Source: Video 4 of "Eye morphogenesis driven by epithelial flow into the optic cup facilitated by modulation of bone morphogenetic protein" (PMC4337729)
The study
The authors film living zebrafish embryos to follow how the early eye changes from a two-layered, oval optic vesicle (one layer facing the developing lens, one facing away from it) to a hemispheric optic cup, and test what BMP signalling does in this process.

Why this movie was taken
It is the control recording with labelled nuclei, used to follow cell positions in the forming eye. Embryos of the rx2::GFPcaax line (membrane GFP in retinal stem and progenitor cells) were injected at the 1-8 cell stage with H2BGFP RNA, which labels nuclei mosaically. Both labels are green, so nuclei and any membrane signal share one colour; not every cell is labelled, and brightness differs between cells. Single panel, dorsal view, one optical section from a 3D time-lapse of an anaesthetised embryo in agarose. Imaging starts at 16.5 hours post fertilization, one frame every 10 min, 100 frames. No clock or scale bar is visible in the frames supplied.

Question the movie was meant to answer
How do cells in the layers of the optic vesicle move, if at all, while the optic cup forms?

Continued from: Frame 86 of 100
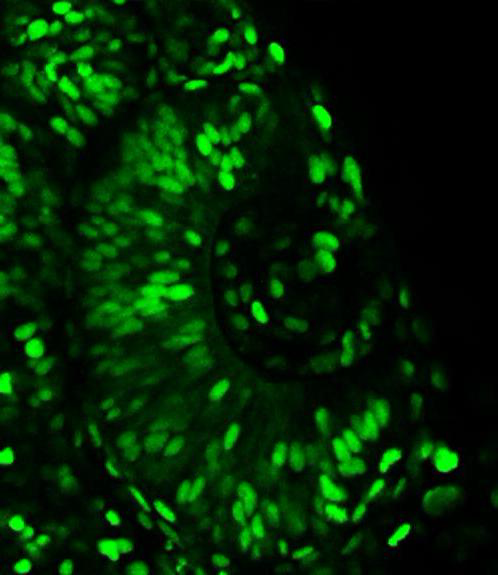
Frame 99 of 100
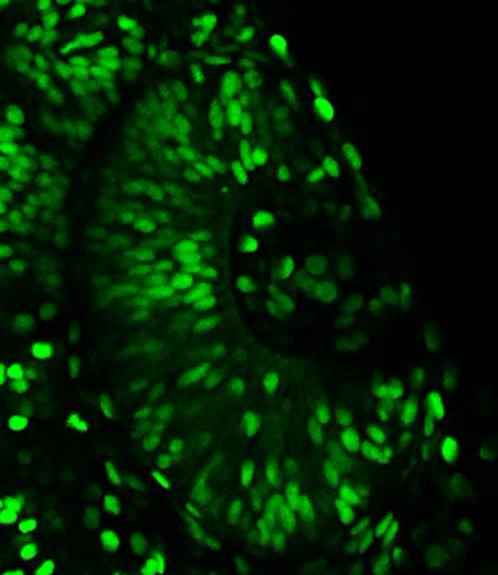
The eye has settled into a hemispheric cup, and its retina is now packing and probably beginning to mature rather than visibly taking in cells. Near the lens, radially aligned retinal nuclei occupy much of the basal side throughout most of these 130 minutes. Some could be newborn ganglion cells, since zebrafish retinal neurogenesis begins at about this age, but interkinetic migration would look similar without a neuronal marker.

At the posterior rim, thin nuclei form an unbroken outer file up to the lip for the first 90 minutes or so, consistent with pigment epithelium having reached the cup's margin, then become patchier. Beneath them, parallel retinal nuclei give way to smaller, scattered ones without a consistent cupward shift, so I see no renewed inflow. Cells there still divide: compact bars appear twice and a ragged nucleus near the end probably splits.

Anteriorly, the gap holds at first, then dim nuclei appear in it and by the end a row spans it beside the lens, so it reflects the depth of the section rather than tissue parting.

In the lens, a bright nucleus facing the retina stays compact for over an hour, then two bodies appear just as the section jumps, so a neighbour entering focus is as likely as division. Deeper nuclei look large and round, fitting early fibre differentiation.

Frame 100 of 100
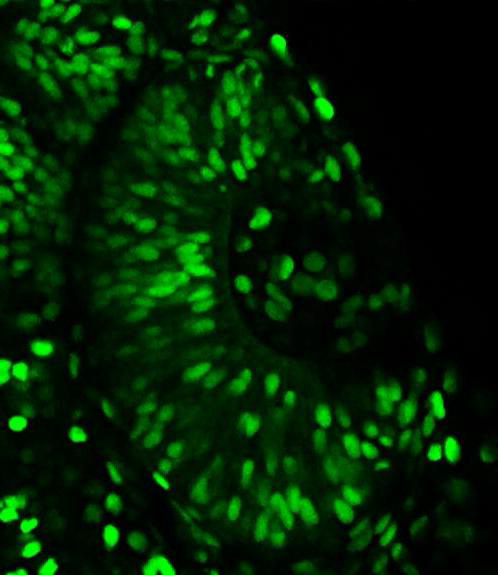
The optic cup holds its form over these last 10 minutes, at about 33 hpf: the lens-retina boundary, the radial order of retinal cells and the thin nuclei along the back of the eye all persist. Cells at the posterior rim show no coordinated cupward shift, so any remaining inflow is too slow to detect in one interval.

Individual retinal nuclei still change. Some rounded ones on the lens-facing side now look elongated and overlap their neighbours, and an oval one farther back gains a second lobe, probably through small nuclear movements within tall cells and slight focal change rather than division.

In the lens, one of the two bodies noted earlier enlarges while the other dims, which leaves their relation as sisters unproven. Behind the eye, an irregular, probably mesenchymal nucleus becomes a compact oval without visible daughters.

The movie therefore ends with a stable, packed retina. The flow of lens-averted cells around the posterior rim, followed in a few nuclei between about 25 and 29 hpf, was its main cell movement.

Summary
The early eye is a proliferating epithelial pouch that becomes a cup by bending its lens-facing layer and by adding cells to that layer around its rim. At 16.5 hpf, labelled nuclei formed a flattened vesicle without a cup. By about 18.5 hpf two layers were recognisable, joined at a rim, with divisions clustered near the presumed lumen. From about 19 hpf the lens-facing layer hollowed as its nuclei moved brainward, leaving a nucleus-poor basal zone; basal constriction probably contributes, as known in zebrafish [PMC5110244]. The lens placode thickened and rounded into this hollow by about 22 hpf.

From about 18.5 to 29 hpf, lens-averted nuclei moved toward and around the posterior rim, while the outer layer behind the recess emptied. Where they could be followed they covered about one nuclear length every 25 to 30 minutes, with no slowing before 29 hpf. Nuclei inside the rim moved cupward and aligned radially, and cells divided throughout. Thin nuclei, probably flattening pigment-epithelium precursors, lined the back of the eye and reached the posterior lip by about 31 hpf. By 33 hpf the cup was stable and densely packed.

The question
The movie answers the question largely: cells of the lens-averted layer do not stay in place but flow around the rim into the retina. Groups advance toward the posterior rim (frames 13–39) while lens-facing cells inside it move away from the lip (frames 25–50). Nuclei at the bend then tilt and line up with the lens-facing arc (frames 51–64), and later ones climb the rim to the cup's edge beside the lens (frames 65–78). Opposed movements beside nearly still superficial nuclei rule out drift. Single tracks here are probable rather than certain, because labelling is mosaic, intervals are 10 minutes and the section is single. Manual tracks in the study's Video 5, from the same recording, support them: posterior nuclei that start lens-averted turn between about frames 56 and 82, and anterior ones join the anterior lens-facing cluster earlier. Other zebrafish work shows that rim cells migrate actively [PMC5380436]. This control movie cannot test BMP's role.

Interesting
1. Rim cells divide during the flow. A cell just inside the lip condensed and split (frames 54–55), and at least one daughter appeared to join the retina. Division may therefore amplify incoming cells without halting their movement. I am confident of the division, less of the daughters' fates. Photoconverting single rim nuclei and imaging in 3D every 2 minutes, with and without cell-cycle inhibition, would test this.

2. The last cells around the rim stop at its edge. Early arrivals moved deeper into the cup, whereas nuclei arriving at frames 70–78 halted beside the lens, the presumptive ciliary marginal zone. Arrival time may thus decide whether a cell becomes central retina or marginal stem cell. Confidence is low to moderate, with few cells and a section that shifts after frame 85. Photoconverting lens-averted cells at successive ages and mapping their place at 72 hpf would test it.

3. The forming lens may lose cells. Bright fragments appeared beside it near 22 hpf, and an irregular nucleus lasted over 100 minutes before leaving fragments (frames 40–54). Death could help lens separation or remove faulty cells, but RNA-injection toxicity is possible. Confidence is moderate; annexin V imaging and caspase-3 staining in uninjected embryos would test it.

